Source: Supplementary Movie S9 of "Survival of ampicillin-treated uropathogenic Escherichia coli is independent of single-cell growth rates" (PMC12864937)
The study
The authors film single cells of uropathogenic Escherichia coli strain CFT073 in a microfluidic device before, during and after ampicillin, to test how growth before the drug relates to a cell's fate.

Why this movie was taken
It belongs to the experiments in which growth is slowed. The flow medium is M9 with 0.2% glucose plus a 40-fold excess of αMG, a non-metabolizable glucose analog. Cells express YFP from a plasmid (green); the authors score loss of YFP fluorescence as lysis. Phase contrast (grey) is merged with it. In this device the large circle is an SU-8 microchamber and the small inner circle an SU-8 pillar supporting the overlying membrane. Ampicillin (50 µg/ml) flows from 03:50 to 08:50 (the legends of the companion movies say this is marked "AMP"), then is washed out. One frame every 5 min for about 24 h; printed clock in h:min, 00:00 to 24:00. The white arrow marks a cell the authors follow. Scale bar 5 µm.

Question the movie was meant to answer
What does each cell, especially the arrowed one, do before, during and after ampicillin, and is its growth before the drug related to its fate?

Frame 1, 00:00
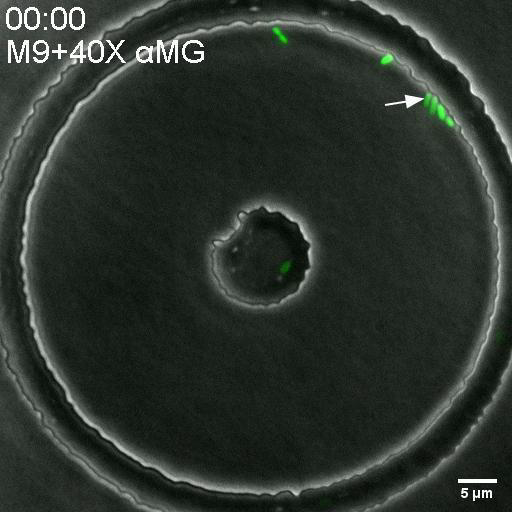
Uropathogenic *E. coli* CFT073 cells are being held in a slow-growth state before meeting ampicillin. Glucose normally enters *E. coli* through the phosphotransferase system, which phosphorylates it on import and feeds it to glycolysis. αMG competes for the same transporter, and its phosphate is a dead end, so at 40-fold excess it should starve glycolysis and, from other work, provoke sugar-phosphate stress that further limits uptake. Ampicillin acylates the penicillin-binding proteins that cross-link peptidoglycan. In general, the cells that lyse fastest are those still building and cutting wall, so slowing growth should delay killing. The experiment asks whether growth differences between individual cells predict who lyses. Cytoplasmic YFP reports this, because it escapes when the envelope ruptures.

No drug is present yet, and every clearly visible cell retains YFP, so their envelopes are intact. Four cells lie side by side against the chamber wall, possibly siblings; the arrowed one at the end is dimmer than its neighbours further along, perhaps from plasmid or expression differences. A short bright cell sits nearby, a rod with a midpoint gap (probably dividing or a just-divided pair) lies further along the wall, and a fainter cell lies at the pillar. The rods are short, about 2–3 µm, consistent with poor nutrition, but one frame cannot show growth rate.

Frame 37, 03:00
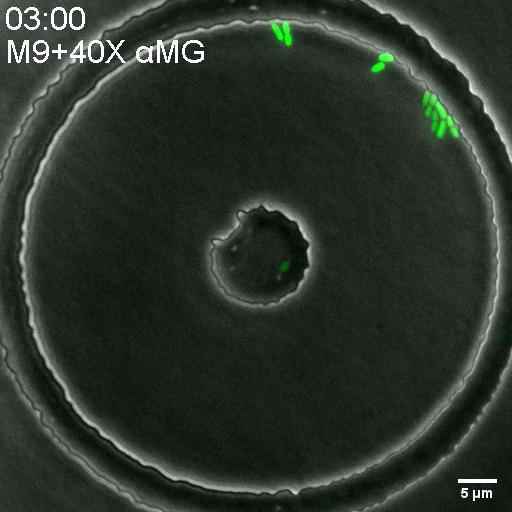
ΑMG has slowed most of these cells rather than stopped them: before ampicillin they still elongate, divide and maintain YFP. The four-cell cluster has become about eight or nine, and the short bright cell lengthened steadily before splitting in the last half hour. YFP-filled area grows at a pace that suggests a doubling time of about two and a half hours, versus about one hour usually reported for *E. coli* in M9 glucose. Some glucose probably still gets past the competitor to fuel wall synthesis, leaving targets for ampicillin.

The arrowed cell does not take part. It stays a single rod of about 2 µm at the end of the cluster for three hours, with no measurable elongation and no division, while the cell lying against it divides by about 01:30 and its upper daughter divides again shortly before 03:00, placing a daughter just below the arrowed rod. The arrowed cell's steady YFP shows an intact envelope, so it is growth-arrested or nearly so rather than lysed.

The rod with the midpoint gap was indeed dividing: its daughters lie side by side by 01:00 and then elongate, one now apparently constricting. The pillar cell shows no growth either; its dim YFP indicates retained contents, but cannot distinguish dormancy from death without lysis.

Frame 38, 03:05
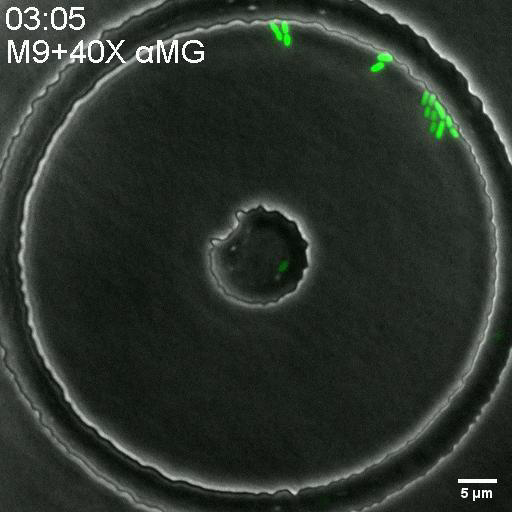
Most of these cells remain in slow, drug-free growth, and nothing measurable changes over these five minutes. With a doubling time near two and a half hours, a 2–3 µm rod should lengthen by only about 0.05 µm in this interval, too little to resolve here, so the lack of visible elongation does not mean that growth has stopped. The arrowed cell is different: its stillness already extends over three hours, long enough for its neighbours to divide.

The wall cluster still holds about nine cells, all with YFP, so no envelope has ruptured. The neighbouring pair and the dim pillar cell also keep their fluorescence. The constricted rod further along the wall still has a dim waist between its two halves. Its septum is probably closing or already closed, with the daughters not yet moved apart.

Ampicillin is 45 minutes away, so this serves as a baseline: the cells enter treatment intact, at different points in their division cycles, and with at least one non-grower among growers.

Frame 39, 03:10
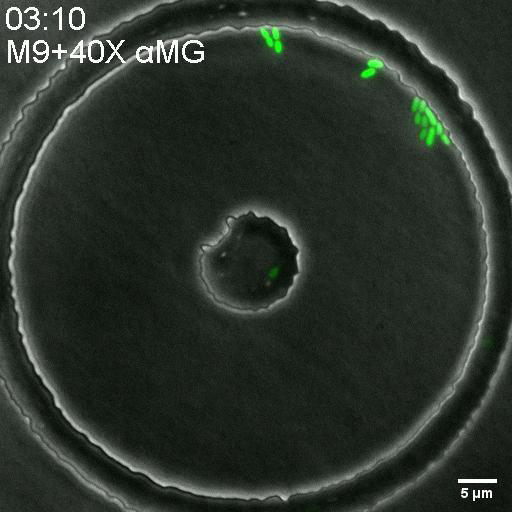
Most of these cells are still in slow, drug-free growth, and no division or lysis occurs in this interval. The whole chamber shifts together with its pillar, so the cells' apparent displacement is stage movement rather than motility or flow carrying them. Relative to the wall and to each other, they essentially hold their places.

All nine or so cells in the wall cluster retain YFP, as do the neighbouring pair, the group further along the wall and the dim pillar cell, so their envelopes remain intact. The two cells at the wall-side end of the cluster show a slightly clearer gap, which could be recent sisters easing apart as their shared pole is remodelled, but the difference is close to frame-to-frame variation.

Ampicillin is 40 minutes away. At a doubling time of about two and a half hours, the growing cells should gain about 20% before it arrives, while the arrowed rod, which has not lengthened so far, will probably meet the drug at the same 2 µm or so.

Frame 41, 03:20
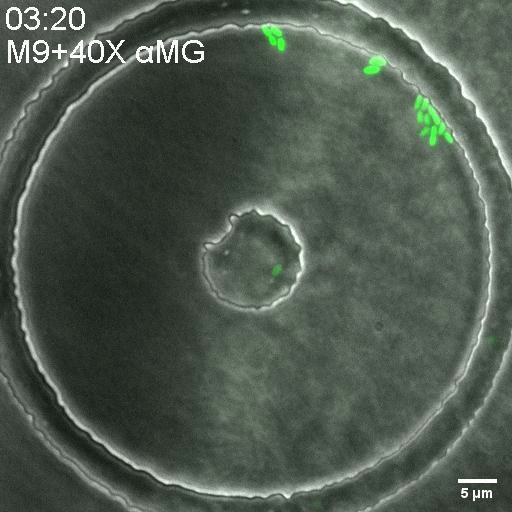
The cells are still growing slowly without drug, and the main change is a rearrangement in the small group furthest along the wall. One cell there pivots from nearly upright to oblique over these ten minutes, already tilting at 03:15, and now lies close against its neighbours. Four compact cells can be distinguished, supporting the earlier reading that the constricted rod has finished, or nearly finished, dividing. The pivot is probably passive: once daughters are held only loosely at their poles, slight growth pressure or flow can swing them. One cell at the inner edge of the large cluster may also have tilted.

No cell loses YFP, so all envelopes remain intact 30 minutes before ampicillin. A mottled haze now brightens much of the chamber, including around the pillar cell; because it covers cell-free areas too, the cells' brighter look, the pillar cell's included, is not evidence of more YFP or renewed activity.

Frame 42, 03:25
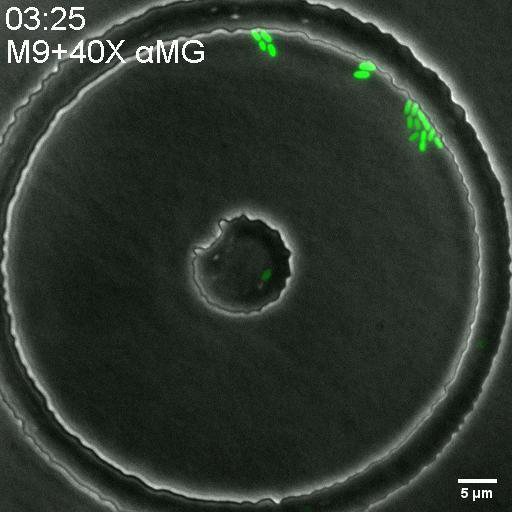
The cells continue slow, drug-free growth, with no division or lysis over these five minutes. The haze has cleared and the pillar cell is again as dim as before, confirming that its brighter look at 03:20 was not renewed YFP production.

The sharper view resolves about nine cells in the wall cluster, all with YFP. The small cell at the inner edge does lie obliquely, supporting the tilt suspected earlier. Lengths differ: several rods are near 2 µm, probably recently born, while one along the wall approaches 3 µm and may be nearer division, unless it is two cells end to end. The neighbouring pair turns slightly and shows a clearer gap, probably passive settling of separated sisters, though better focus contributes.

With 25 minutes left, ampicillin should meet cells at different division stages, some perhaps building septa. Length alone, however, does not reveal how fast each is growing.

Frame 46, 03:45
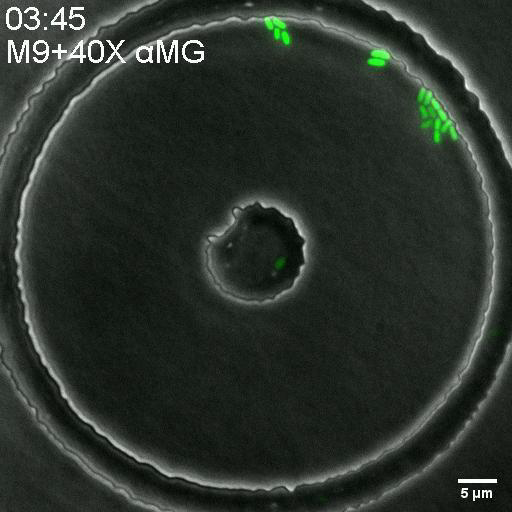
At least one cell in the wall cluster is partway through division just before ampicillin arrives, so wall synthesis is still active despite αMG. The upright rod at the cluster's inner edge was nearly continuous at 03:25. It develops a dim waist from about 03:30, which persists and deepens, and now shows two bright halves. This fits constriction at midcell, in which the FtsZ-guided division machinery, including PBP3, builds the new poles; PBP3 is among the penicillin-binding proteins ampicillin can inhibit. A dim waist does not show that the septum has closed, so the halves may still share one cytoplasm.

The nearly 3 µm rod along the wall also shows a midpoint notch by 03:40, supporting a late-stage or just-divided cell, though less clearly. The cluster thus holds about ten or eleven compartments. The arrowed rod at the end of the cluster shows no waist and no clear lengthening, so it meets the drug as a non-grower beside growing neighbours.

The two bright neighbours settle more parallel and may be slightly longer. The pillar cell remains dim and non-growing. No cell loses YFP, so all enter treatment, five minutes away, with intact envelopes but in different growth states and cell-cycle stages.

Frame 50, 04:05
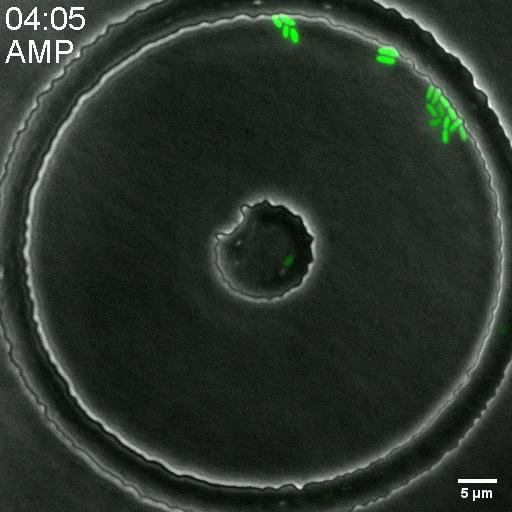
Ampicillin has been flowing for 15 minutes, and the cells are absorbing this first exposure without visible damage. Every cell in the wall cluster, the neighbouring pair and the four-cell group further along the wall keeps its YFP, and none shows an obvious bulge, so no envelope has failed. The pillar cell also stays dim and unchanged.

The drug has probably begun acylating penicillin-binding proteins, but blocked enzymes do not burst a cell by themselves. From other work, lysis comes later, as stalled synthesis and continuing hydrolase activity open gaps that turgor can tear. With a doubling time near two and a half hours, these cells should insert and cut wall slowly, so that damage should build slowly too.

The growers have not visibly stopped: the YFP-filled area of the cluster, the pair and the far group keeps rising at close to its pre-drug pace, by several per cent since the drug arrived. The arrowed rod at the cluster's end still does not lengthen. The inner-edge rod keeps its dim waist, but no new division is clear, and whether its septum can still close with PBP3 under attack is unknown.

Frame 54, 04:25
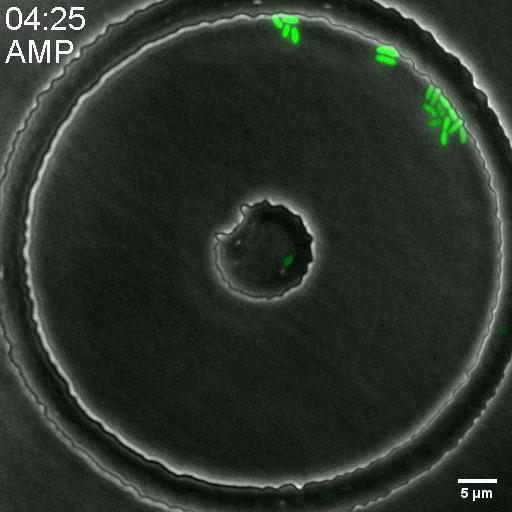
The cells have now had ampicillin for 35 minutes and none has lysed: the wall cluster, the neighbouring pair, the group further along the wall and the dim pillar cell all keep their YFP, with no clear bulge. Growth continues under the drug: the YFP-filled area of the cluster, pair and far group has risen by roughly 15–20% since 03:45, close to the pre-drug pace. The cluster also loosens, its inner cells edging away from the wall, as expected if elongating cells push on each other. The arrowed rod at the end stays near 2 µm, so it is not part of this growth.

The inner rod of the neighbouring pair may be gaining a faint midpoint dip, but this is too weak to call a septum, and whether it could finish under the drug is unknown.

In fast-growing *E. coli*, ampicillin at several times the inhibitory dose often begins lysing cells within about half an hour to an hour. Intact cells here therefore fit slow wall turnover delaying damage, but it is too early to call any of them survivors.

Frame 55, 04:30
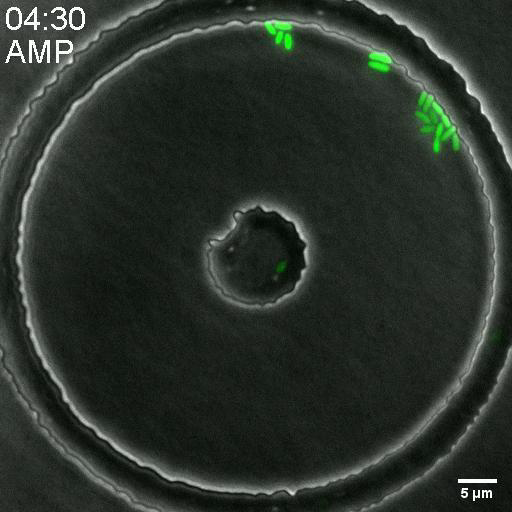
The cells pass 40 minutes in ampicillin with no lysis. The wall cluster, the neighbouring pair, the four-cell group and the dim pillar cell all keep their YFP, and none shows a clear bulge, so any wall damage so far is still being contained. The whole chamber shifts with the stage, but the cells hold their places relative to one another.

Nothing is resolvable over five minutes alone, but since 03:45 the YFP-filled area of the cluster, the pair and the far group has risen by about 20–25%, much as it would without drug. Ampicillin has therefore not yet arrested the growers' expansion, which means they keep stressing a wall they may no longer be able to cross-link properly. The arrowed rod has not lengthened, so it should be accumulating less of this damage. The inner rod of the neighbouring pair now looks nearly uniform along its length, so the faint midpoint dip suggested at 04:25 was probably not a developing septum.

Intact YFP shows that the cells have not ruptured, not that they will recover.

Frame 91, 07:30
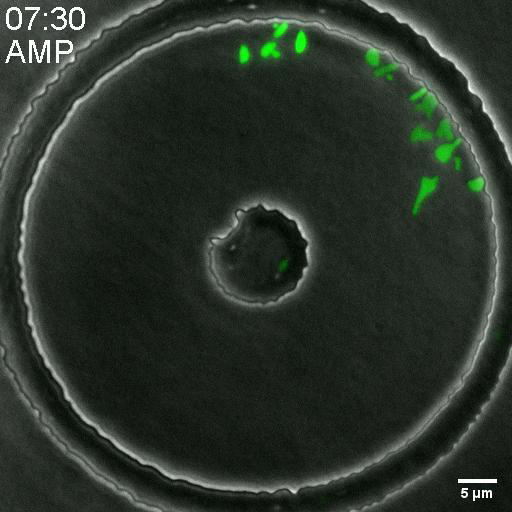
Ampicillin damage separates growers from the arrowed non-grower: the growing cells lose their rod shape while the arrowed cell keeps it. The growers first lengthen until about 05:25. From 05:15 they bulge, often near midcell and on both sides, making crossed forms. One had a pre-drug waist that filled in to leave a single long rod before it bulged at about 05:35. This fits blocked synthesis with continuing cutting where cells were preparing to divide; bulges under ampicillin are known from other work [PMC8372035]. Bodies become triangular, branched, lemon-shaped or long-tailed.

Between 05:25 and 05:45 the wall-side cell of the neighbouring pair bulges and moves to the far group. Its partner pushes out a bulge on each side from about 06:00; one grows into a rounded body as the rod dims and thins, so contents probably pass into it. Two growers probably lyse under drug: one in the far group dims at 06:15 and is gone by 06:20, and a rounded cluster cell is gone by 06:30.

The arrowed rod stays at the wall, turns as its neighbours swell, and at 07:30 is still smooth, having lengthened only from about 2.0 to 2.3 µm since 06:45. The pillar cell is unchanged.

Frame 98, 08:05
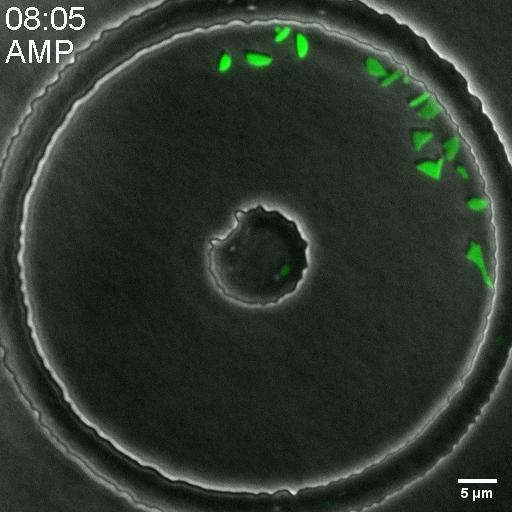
The damaged cells survive a further 35 minutes of ampicillin without visible lysis, and the arrowed rod is now slowly elongating beside them. It keeps smooth sides while lengthening from about 2.3 to 2.6 µm, the first sign of growth in this cell, although drug is still flowing. It may have begun building wall just as its neighbours fail, but why its wall holds cannot be seen; a small part of the change could be tilt.

Every other YFP-filled body present at 07:30 can still be accounted for, including the small fragments. The thin, dimmer rod left from the neighbouring pair and the larger body that bulged from it both keep their signal.

The damaged cells' outlines continue to change. In the group furthest along the wall, the branched cell becomes a smooth half-moon by 07:50, and the cluster's short-tailed cell becomes more triangular. A weakened wall that no longer fixes shape could allow this, but an irregular cell rolling over would look similar. The long-tailed cell relocates to the chamber wall between 07:35 and 07:40 with its shape largely preserved, probably carried by flow. The pillar cell stays dim and unchanged. Retained YFP rules out complete rupture, but does not show that the misshapen cells can rebuild a wall.

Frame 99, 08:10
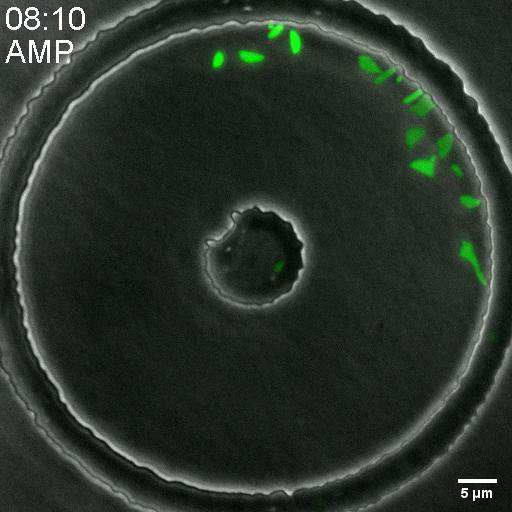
The ampicillin-damaged cells hold steady over these five minutes. Every body seen at 08:05, including the two small fragments and the long-tailed cell, still contains YFP after 4 h 20 min of drug, so no envelope has visibly ruptured. The cells move together with the chamber and pillar, which is stage shift, and they keep their places relative to one another.

One triangular cell in the cluster looks rounder, and the lemon-shaped cell near the wall looks flatter on one side. A weakened wall might allow such changes, but slightly softer focus or a small roll could produce them too, so neither is firm evidence of further deformation. The pillar cell remains dim and unchanged.

This stability suggests that turgor and the remaining envelope are roughly in balance, probably helped by slow metabolism, rather than that the wall is being repaired. With 40 minutes of drug left, washout will be the test of whether any of these misshapen cells can regrow.

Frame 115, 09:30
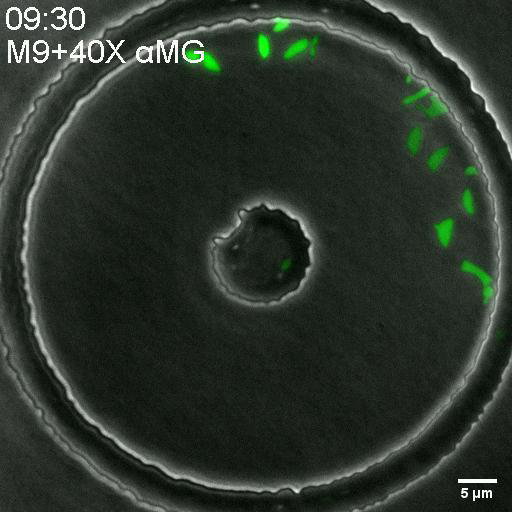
The arrowed rod is the first cell to resume clear growth: it lengthens from about 2.6 to 3.0 µm by the end of ampicillin at 08:50, then to roughly 3.8 µm by 09:30, with a steady width near 0.9 µm. Elongation about doubles in rate after washout, so the wall-building machinery that maintains a rod is working despite αMG. It has not divided yet. Acylated penicillin-binding proteins recover slowly, so division, which needs PBP3, may be lagging behind elongation.

The misshapen cells do not regain rod shape in the same 40 minutes, and every body present at 08:10 can still be matched, including the small fragments and the dim pillar cell.

Between 09:00 and 09:05 the rounded body and the thin rod left from the neighbouring pair vanish from their place and reappear beside the group furthest along the wall, whose members also shift. This is probably relocation by flow disturbed at the medium switch, not lysis. The thin rod now looks more ragged and may be breaking up. The triangular cell had already left the cluster by 08:50 and then turns. The long-tailed cell bends and by 09:30 shows a bulb at its wall-side end, either new swelling or a rotated view.

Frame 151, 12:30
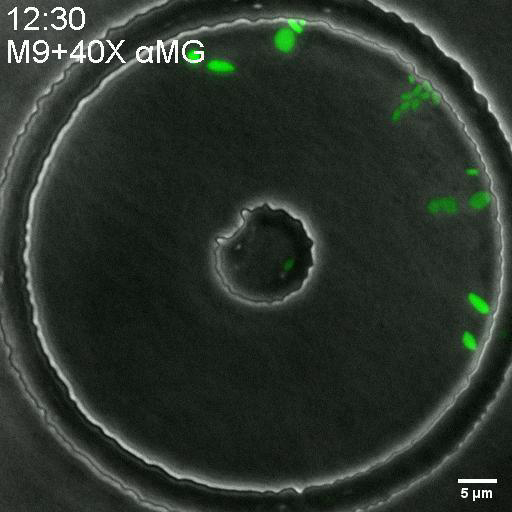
The arrowed cell, which did not grow before ampicillin, regrows and divides, while damaged former growers disappear. Its smooth rod reaches about 5 µm, constricts at midcell around 10:00, becomes two cells by 10:20, four by 11:00 and about eight by 12:20. Area only rises roughly 2.4-fold between 10:10 and 12:30, so these rapid divisions cut an elongated cell back to short rods: septation, and so probably PBP3 activity, is restored after elongation. YFP per cell falls by about half, as expected if growth dilutes it.

Most losses occur while this one cell recovers. Its swollen neighbour is gone by 10:30, as is the triangular cell by 10:35, and one of two dim cells by 10:55. The relocated rounded body turns from spindle to sphere within five minutes at 10:00 and is gone by 11:05. Delayed lysis is likely, though flow could have removed some.

The long-tailed cell's bulb separates by 10:00; the rest becomes a dumbbell, then a single spindle by 11:25, through either division with loss of one half or retraction. The other dim cell lengthens and becomes lobed without clearly dividing, and a lemon-shaped cell swells into a sphere, probably still wall-deficient. The pillar cell does not grow.

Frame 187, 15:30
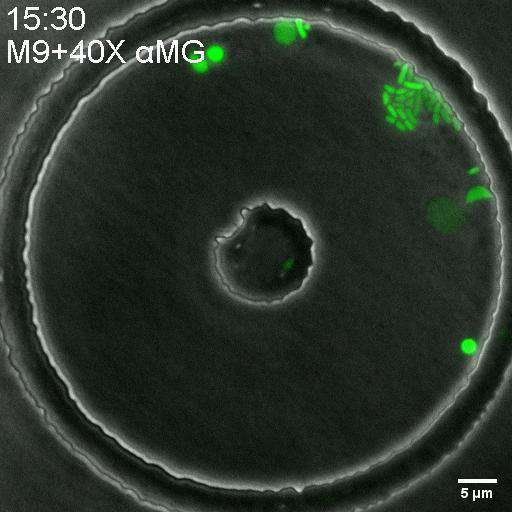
The arrowed cell's lineage now fully recovers while most drug-damaged cells lose wall control. The wall colony grows from about ten bodies to more than thirty uniform rods, and its area rises about 3.6-fold in three hours, a doubling time near 1.6–1.7 h, faster than the roughly two and a half hours of other cells before the drug. Area is not inflated by cutting up long cells, so this is real growth. Its YFP also brightens, so synthesis outpaces dilution: these cells are making protein as well as wall under αMG.

The lobed cell instead balloons by 13:30 into a faint disc nearly 5 µm across, then holds steady. Its YFP is probably diluted, perhaps partly leaked, inside a membrane with little wall. The spindle vanishes between 14:00 and 14:05, likely delayed lysis, although flow could have removed it. Two bright lemon-shaped cells round up, both by about 15:05; they become compact but stay bright, which suggests loss of residual wall restraint without rupture. The rods beside the large sphere do not clearly multiply. The pillar cell still shows no growth: persistent YFP without growth is not recovery.

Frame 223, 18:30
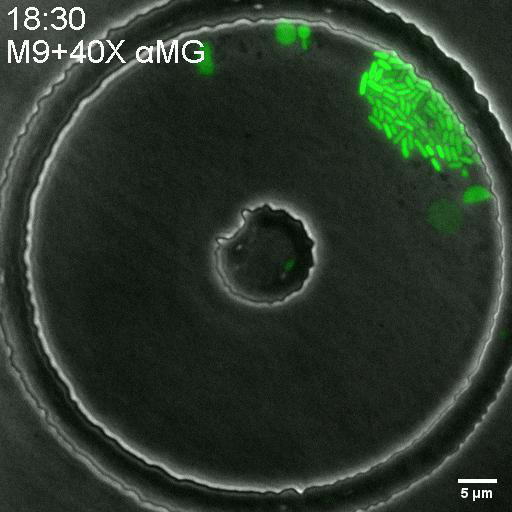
The arrowed cell's lineage grows steadily, while cells that never regained rod shape keep failing. The wall colony expands from about thirty-five rods to roughly 90–100, its area rising nearly three-fold, a doubling time of about two hours, slightly slower than in the previous interval but still faster than the growers managed before ampicillin. Uniform rods with brighter YFP imply restored wall building, division and protein synthesis; the faster growth may reflect adaptation to αMG.

The isolated bright sphere keeps its YFP until 16:45 and is gone by 16:55, about eight hours after washout began. The bright pair persists until 17:30, then by 18:00 leaves one dim, elongated body, probably through lysis of one and swelling or leakage of the other. Such abrupt losses fit rupture of wall-weakened cells, though flow could remove them.

One of the rods beside the large sphere becomes a rounded body with a stalk rather than multiplying. The half-moon, faint disc and pillar cell persist without growth.

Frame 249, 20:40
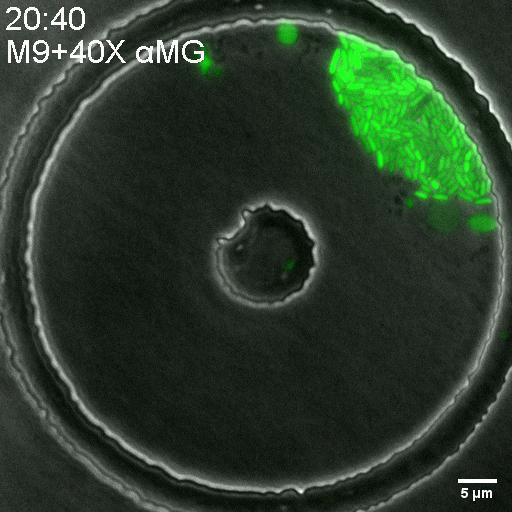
The recovered lineage keeps up its pace: the wall colony roughly doubles in area in just over two hours, reaching perhaps 200 closely packed rods, with no sign yet that crowding slows growth. Expanding cells push their neighbours, carrying the half-moon cell along the wall and a small YFP-filled fragment ahead of the colony edge. The half-moon becomes a fuller oval without dividing, so reshaping or rolling fits better than recovery. The faint disc holds its place as rods reach its edge and remains non-growing.

A few rods inside the colony stand out as dim. Plasmid loss, low expression or lysed cells held in place could explain this; the frames cannot decide.

Wall-deficient survivors keep failing. The stalked body beside the large sphere vanishes between 18:50 and 19:15, while the dim elongated body collapses to a compact remnant and a faint fragment. Rupture or leakage, over ten hours after washout began, is likely, though flow could have removed the former. The large sphere and pillar cell persist unchanged.

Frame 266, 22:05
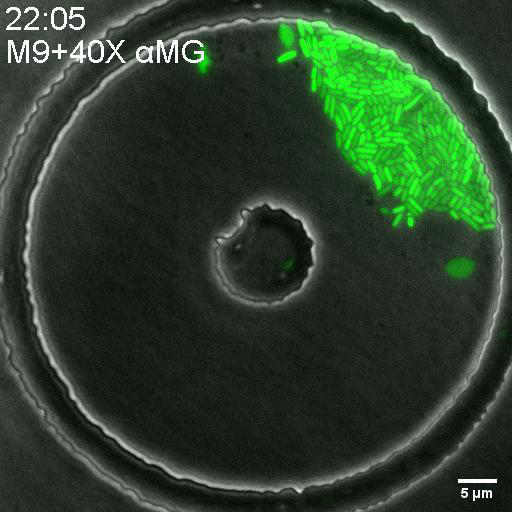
The recovered lineage keeps growing while another wall-damaged survivor is lost. The rod colony's area increases only about 1.45-fold in 85 minutes, a doubling time near two and a half hours, so its spread is now slowing. Crowding or local nutrient limits could explain this, and so could rods tilting or stacking, which hides growth from an area measurement. Its margin grows around the faint disc, leaving a concave edge, so the disc probably resists as a pressurised body rather than being an empty ghost. It is still faintly visible at 22:00 and gone by 22:05, over 13 hours after washout began. Late rupture is likely, but the neighbouring half-moon-derived cell jumps several micrometres from the colony in the same interval, so a flow disturbance could have removed the disc.

That neighbour looks lemon-shaped, then round from about 21:20 to 21:50, then lemon-shaped again. This reversibility favours a flattened cell rolling, not wall repair. The large sphere stays round until advancing rods reach it, then becomes oval, either squeezed because its envelope is soft or tipped sideways. The pillar cell remains dim and non-growing.

